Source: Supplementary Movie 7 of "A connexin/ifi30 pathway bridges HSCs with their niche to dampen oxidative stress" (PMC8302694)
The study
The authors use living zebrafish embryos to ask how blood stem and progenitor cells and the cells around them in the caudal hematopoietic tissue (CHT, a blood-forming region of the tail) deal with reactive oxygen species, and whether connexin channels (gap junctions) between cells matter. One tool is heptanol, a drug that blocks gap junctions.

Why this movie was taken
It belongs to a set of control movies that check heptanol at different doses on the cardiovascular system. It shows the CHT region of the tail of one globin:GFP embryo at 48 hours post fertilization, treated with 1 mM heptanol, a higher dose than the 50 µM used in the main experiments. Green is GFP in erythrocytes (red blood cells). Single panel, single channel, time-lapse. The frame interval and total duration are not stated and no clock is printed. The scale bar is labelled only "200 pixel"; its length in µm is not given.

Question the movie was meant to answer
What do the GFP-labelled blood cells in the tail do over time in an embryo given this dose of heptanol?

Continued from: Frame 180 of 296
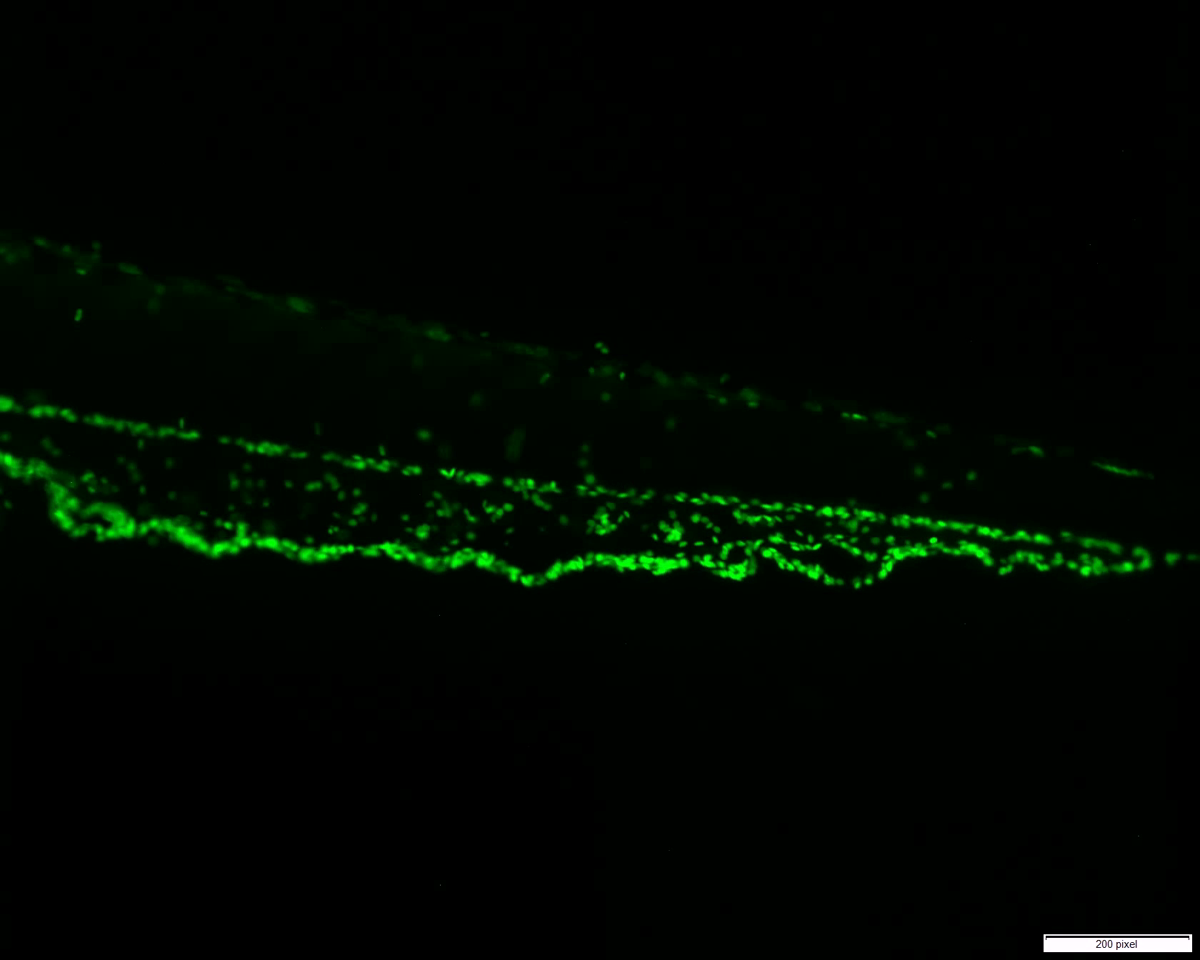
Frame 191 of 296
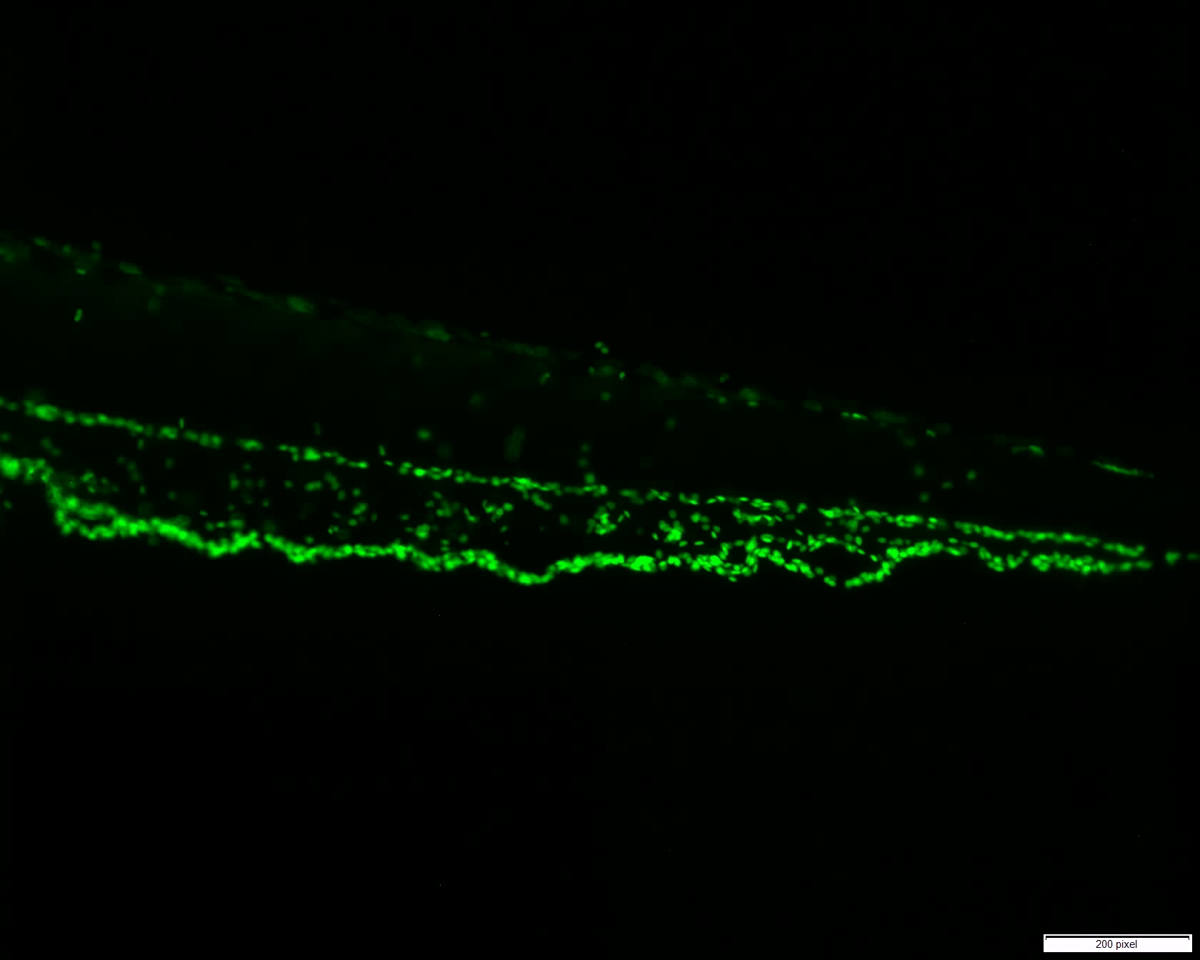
The heart is probably still pushing erythrocytes through the tail loop, at much the same reduced pace as in the previous interval. Two proximal arterial gaps move tailward together by six to seven cell lengths, one passing from mid-train toward the middle artery, and red cells keep following from upstream. Looser batches have entered the artery, but flow continues.

In the vein between the turn and the deep scallop, a break opens and later closes as cells arrive from the tail tip, leaving the turn thinner. Cells on both sides of it drift headward without stopping, so it is another stretch of plasma carried round from the artery.

At the scallop, cells advance down the tailward limb to the bottom, the upper channel becomes more continuous, and the crowd at the headward junction loosens as it moves on.

Intersegmental and dorsal vessel cells, and most scattered plexus cells, remain in place.

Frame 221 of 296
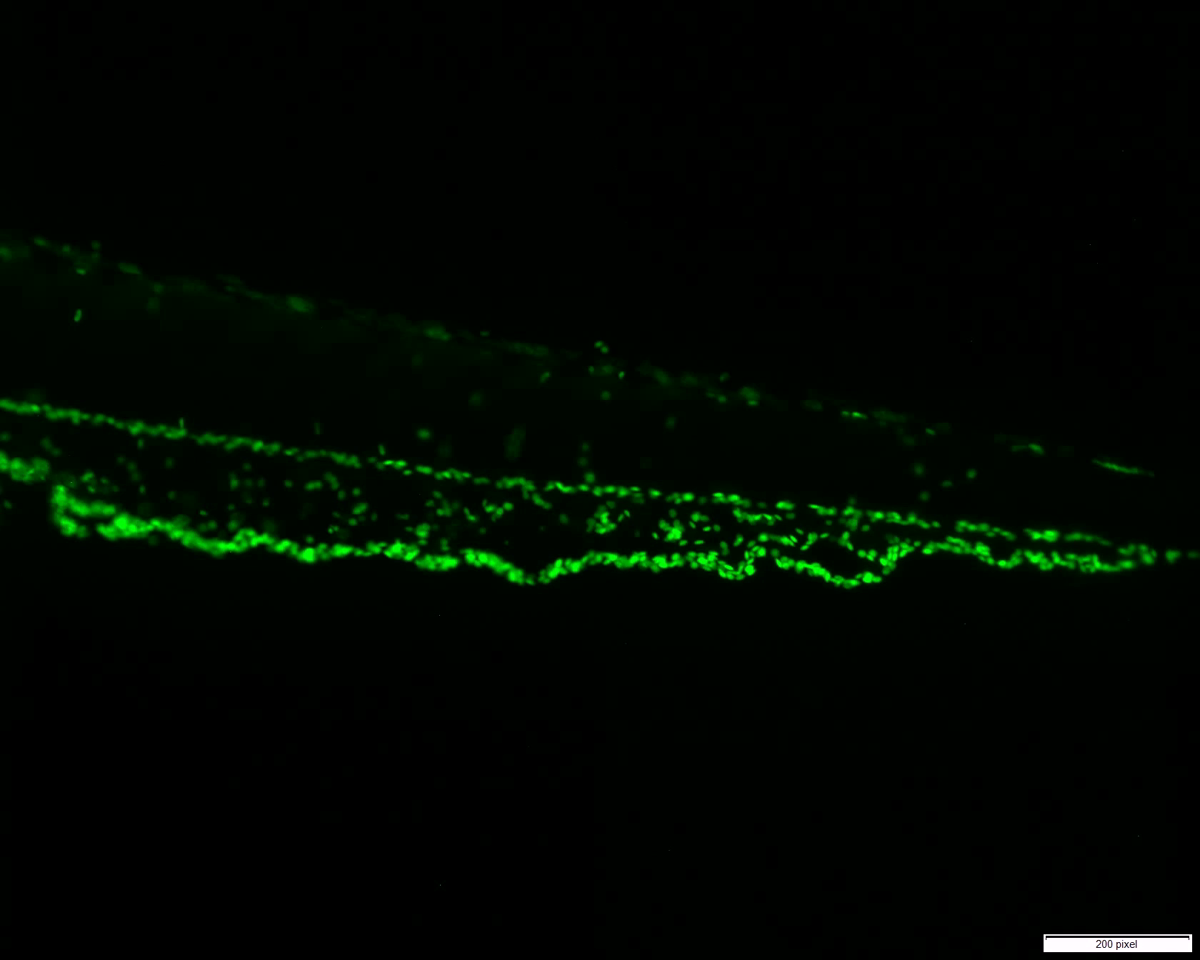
The heart is probably still feeding the tail, because a more continuous file of erythrocytes now fills the proximal caudal artery where looser trains entered before. It remains thinner than the file that opened the movie, so supply has recovered only partly. Downstream, the dense distal file has broken into shorter trains: the thinning first seen upstream has now travelled to the end of the artery. Individual gaps are hard to match across the interval, but cells advance evenly at about 85% of the opening pace, unchanged from the last interval.

Red cells again gather at the tail-tip turn. In the vein just before the deep scallop, a sparse stretch appears early and refills by the later frames as cells arrive from behind, so batches still return headward. The scallop's lower path ends densely filled while its upper channel becomes patchier, probably because the two parallel routes receive changing shares of cells. Farther headward, a small break opens at the vein's steep bend.

Intersegmental and dorsal vessel cells, and most scattered plexus cells, stay put.

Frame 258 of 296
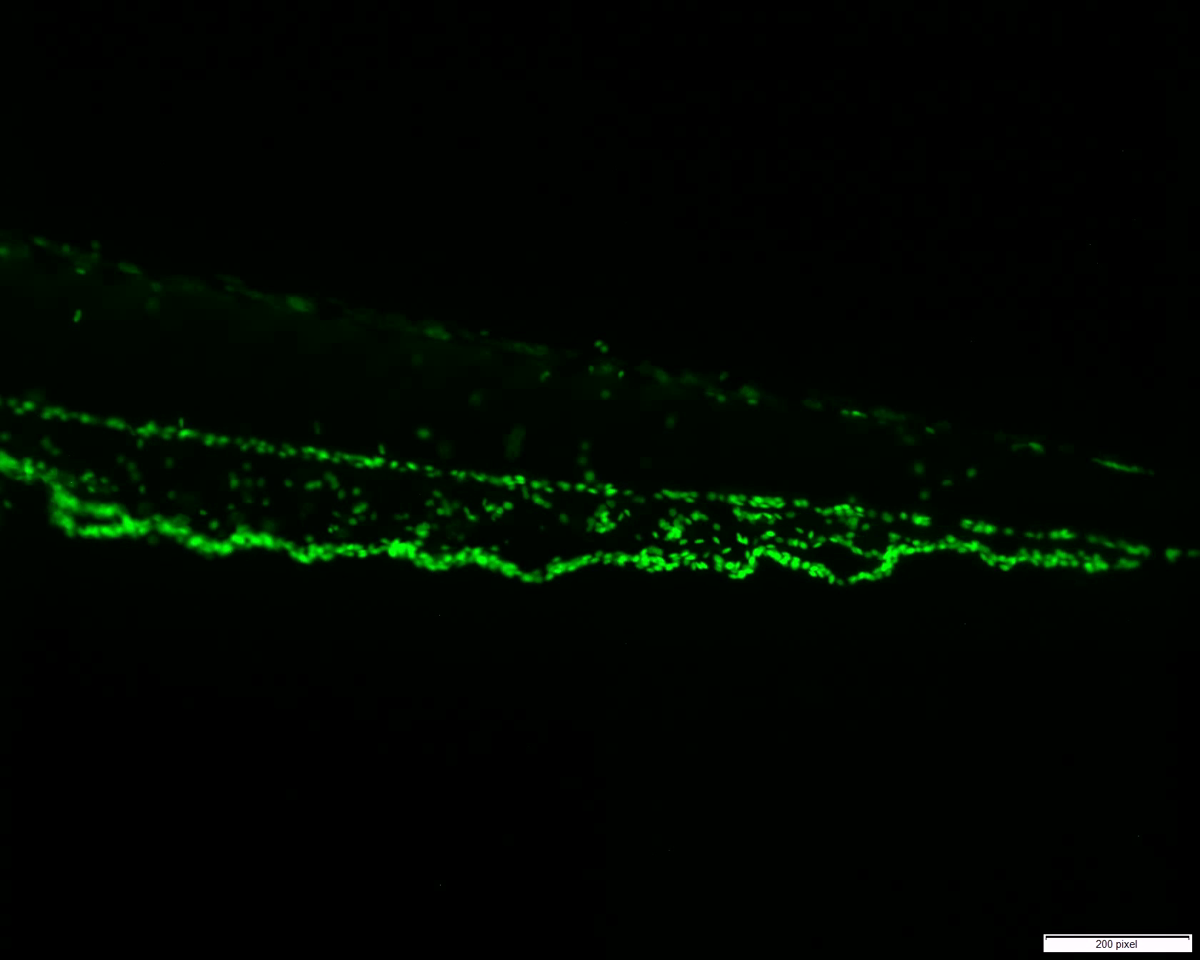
The heart is probably still driving the loop, but below its opening strength. One tightly packed group of erythrocytes can be followed through the middle of the caudal artery from midway on. It moves tailward by about nine cell lengths in roughly half the interval, evenly and without reversing. The pace is close to that of the last few intervals and about a sixth below the start, so the earlier slowing has lasted.

The proximal artery loosens again into short trains with cells still entering, and the distal artery now carries wide plasma gaps too. Red cells are therefore spread more thinly along the whole artery than at the beginning, while the vein stays well filled.

In the vein, the small break at the steep bend closes as blood returns headward. Cells thin at the bottom of the deep scallop and spread into a looser file just headward of it, as dense stretches drain onward. Intersegmental and dorsal vessel cells, and most scattered plexus cells, remain in place.

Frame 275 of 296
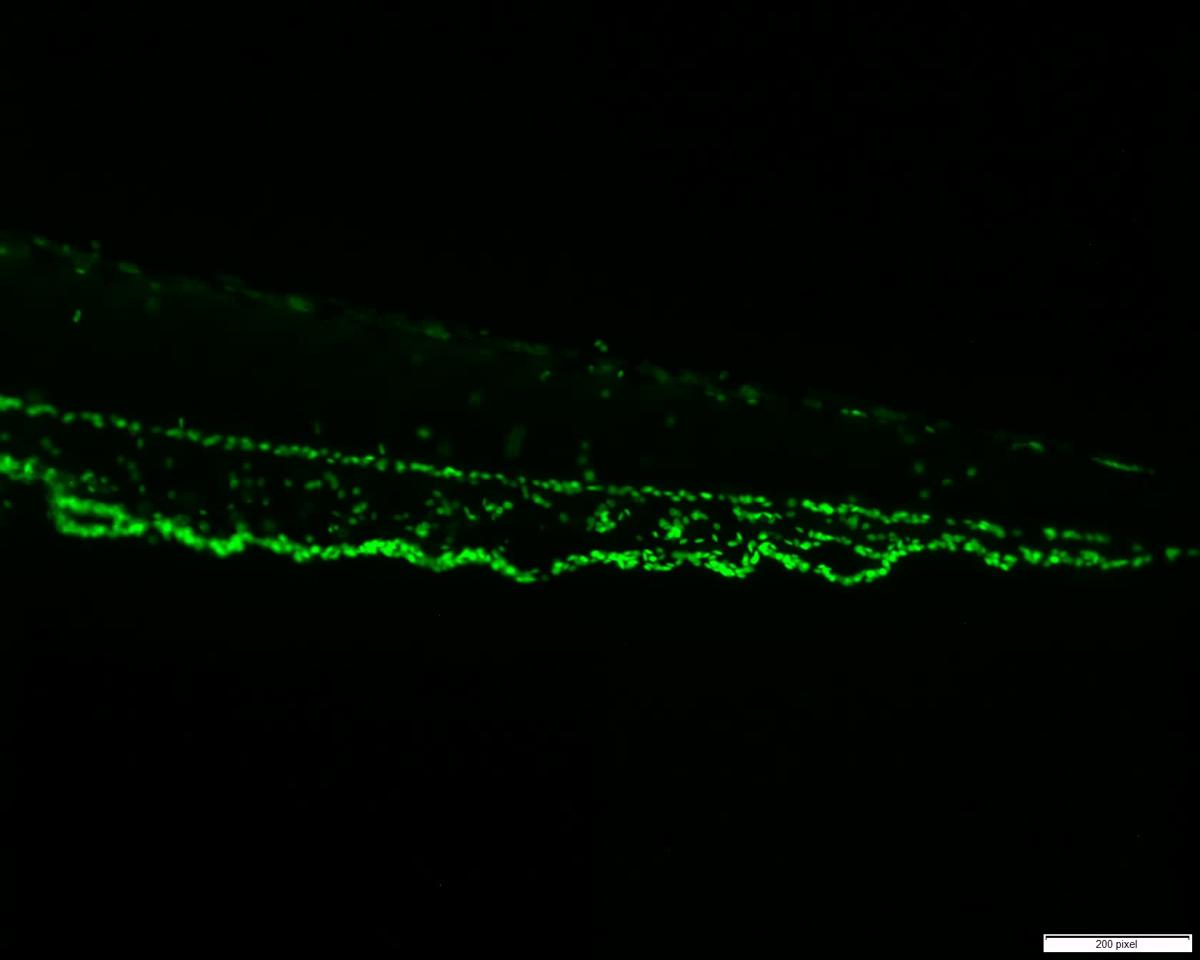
The heart is probably still driving the loop while its output to the tail slowly falls. A dense group of erythrocytes in the distal caudal artery, and the plasma gap ahead of it, move tailward together by about eight to nine cell lengths, evenly and without reversal. Arterial pace is now about four-fifths of the opening value, continuing a gradual decline. Short trains still enter the proximal artery.

At the tail tip, the last arterial cells ahead of the gap pass the turn, while the dense venous file beyond it drains headward and loosens. Delivery there is again batchwise, with a plasma-rich stretch now approaching the turn. Farther headward, erythrocytes refill the bottom of the deep scallop and crowd near its headward junction, so its earlier thinning was temporary.

Intersegmental and dorsal vessel cells, and most scattered plexus cells, remain in place.

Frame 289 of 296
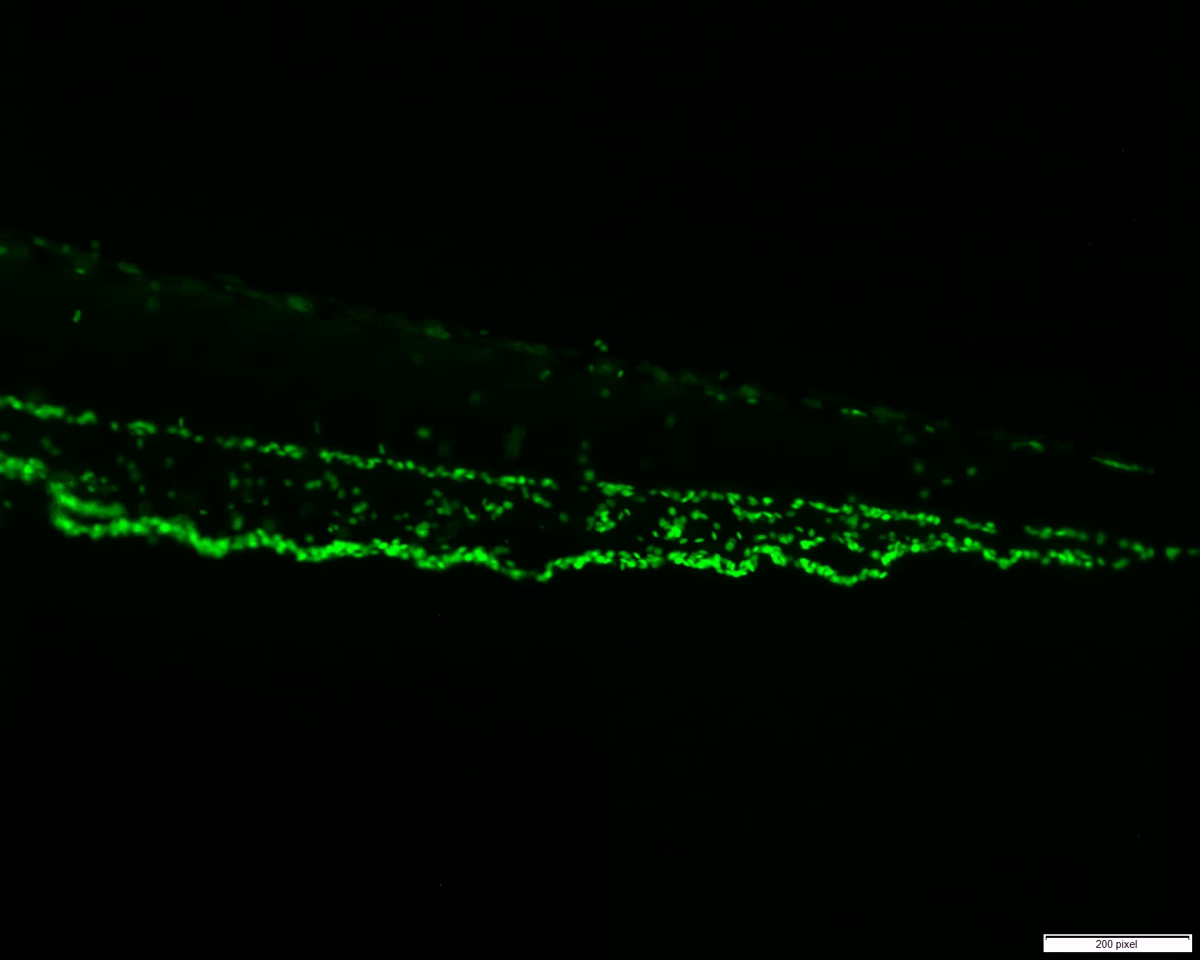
Circulation continues but is slowing as the recording nears its end. In the distal caudal artery, the plasma gap behind the tail-tip group of erythrocytes moves tailward by about six to seven cell lengths, evenly and without reversing, and cells all along the artery now advance at about three-quarters of the opening pace. A gap in the middle artery widens as it reaches an intersegmental vessel's mouth, and short trains still enter upstream, so red cells continue to arrive, though thinly. A heart losing output is the likely cause; rising resistance in the tail is an alternative.

At the tail tip, the plasma-rich stretch passes into the vein: arterial cells now occupy the turn while the dense venous file ahead drains headward, leaving scattered cells between. The deep scallop's tailward limb opens a break from midway, probably as cell shares shift between the parallel channels.

Intersegmental and dorsal vessel cells, and most scattered plexus cells, remain in place. Thus this embryo sustains circulation at 1 mM with a measurable decline, and without a time scale its speed cannot be given in absolute terms.

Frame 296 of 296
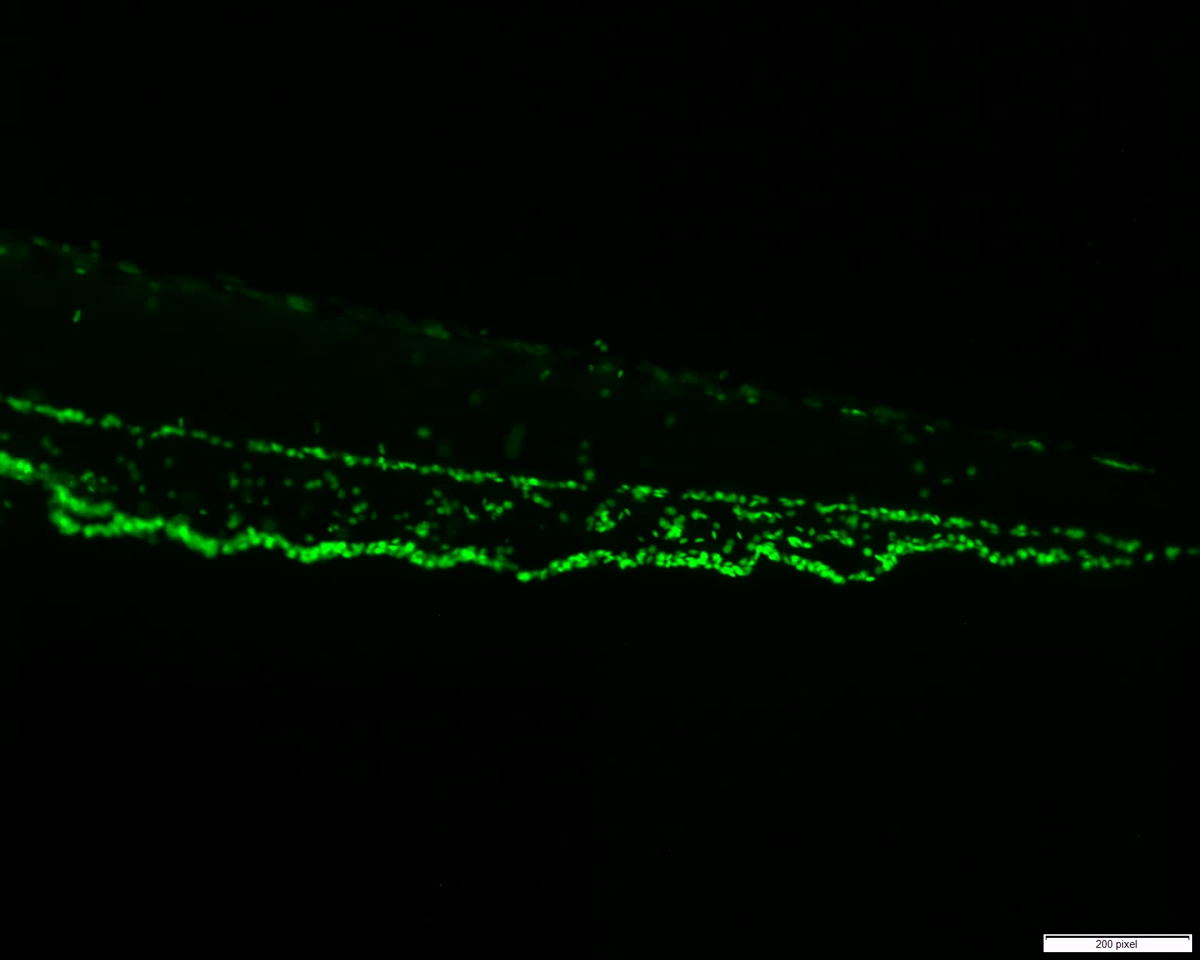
The tail loop is still flowing as the recording ends, at its slowest. The mid-arterial gap advances about three cell lengths past the intersegmental mouth, and arterial cells now cover about 0.4 of a cell length per frame, against about 0.6 at the start, a fall of roughly a quarter. They keep moving to the last frame, so this is a run-down and not an arrest. The tail-tip group of erythrocytes rounds the turn and loosens. In the vein, cells climb headward from the deep scallop's bottom, and the break in its tailward limb moves down toward the bottom with the blood.

Intersegmental, dorsal and most scattered plexus cells have barely moved throughout. Low pressure, lodging or a heptanol effect could each explain this.

At 1 mM, this embryo therefore keeps directional arterial delivery and venous return to the end, but with falling speed and fewer red cells in the artery, so fewer cells reach the tail. Static spots keep their brightness, so fading does not explain the thinner file. The faint ripple in arterial speed suggests that a heart is still beating, but its strength cannot be measured from the tail alone.

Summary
Erythrocytes move tailward through the caudal artery, around the tail-tip turn, and headward through the caudal vein and connected plexus channels, without arrest or backflow through frame 296. No frame interval is given, so times are frame numbers. Flow is an even creep; the apparent holds and jumps are repeated and skipped frames, one set in every ten. Arterial pace falls gradually, from about 0.6 cell lengths per frame (frames 1–40) to about 0.4 at the end, a drop of roughly a quarter; venous pace falls too. The arterial file also thins. Gaps appear upstream by frame 41, the middle artery thins by about frame 120 and the distal artery by about frame 220. With both effects, red cell delivery falls by roughly 40%, while most of the vein stays nearly as full. Gaps and trains travel together and round the turn in batches. Dense stretches pass through the deep venous scallop without stopping. A faint ripple of about 5% in arterial speed, every five to six frames, probably reports a heartbeat. Most intersegmental, dorsal and scattered plexus cells stay put.

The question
At 1 mM heptanol, labelled erythrocytes keep circulating through the main tail loop to the end, but slowly, with little pulse and in declining numbers, and no intersegmental vessel shows moving cells. In the study's 50 µM recording, of a tail whose vessels match so closely that it may be the same embryo, arterial cells are too streaked to follow between frames, a clear pulse recurs about every five frames, and red cells pass through about ten intersegmental vessels. A 48-hour intersegmental vessel normally carries pulsatile red cell flow (PMC10721208). Circulation therefore looks impaired. In a companion recording of another embryo's heart at 1 mM, the chamber walls move far less than in the untreated heart, consistent with a weak pump. Heptanol near 1 mM also blocks sodium and calcium channels in other preparations (PMC9321110), so the effect cannot be assigned to gap junctions. Frame intervals and exposures are assumed similar between recordings, and this is one animal.

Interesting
First, intersegmental cells stay put while arterial trains pass their mouths. However, about half of the static dorsal and plexus spots sit in the same places in the 50 µM recording, so many were not stopped by this dose. The lost intersegmental traffic is the stronger sign. Low pressure, lodged cells or narrowed vessels could explain it. Imaging endothelium and a plasma tracer before treatment, during it and after washout would separate these.

Second, the beat seems to persist at a rate close to that at 50 µM while the flow it drives becomes small. I am fairly confident of the ripple, less so that it is the heart. This would fit weakened contraction more than a slowed rhythm. Imaging heart and tail together would test it.

Third, red cells thin in the artery but not in most of the vein. I am confident of the thinning; its cause is open. Cells may be held back upstream, for instance in the heart or the veins. Counting cells entering and leaving the tail, alongside imaging of the heart and yolk veins, could test this. Blood stem cells in the plexus might then meet lower shear, which is speculation.

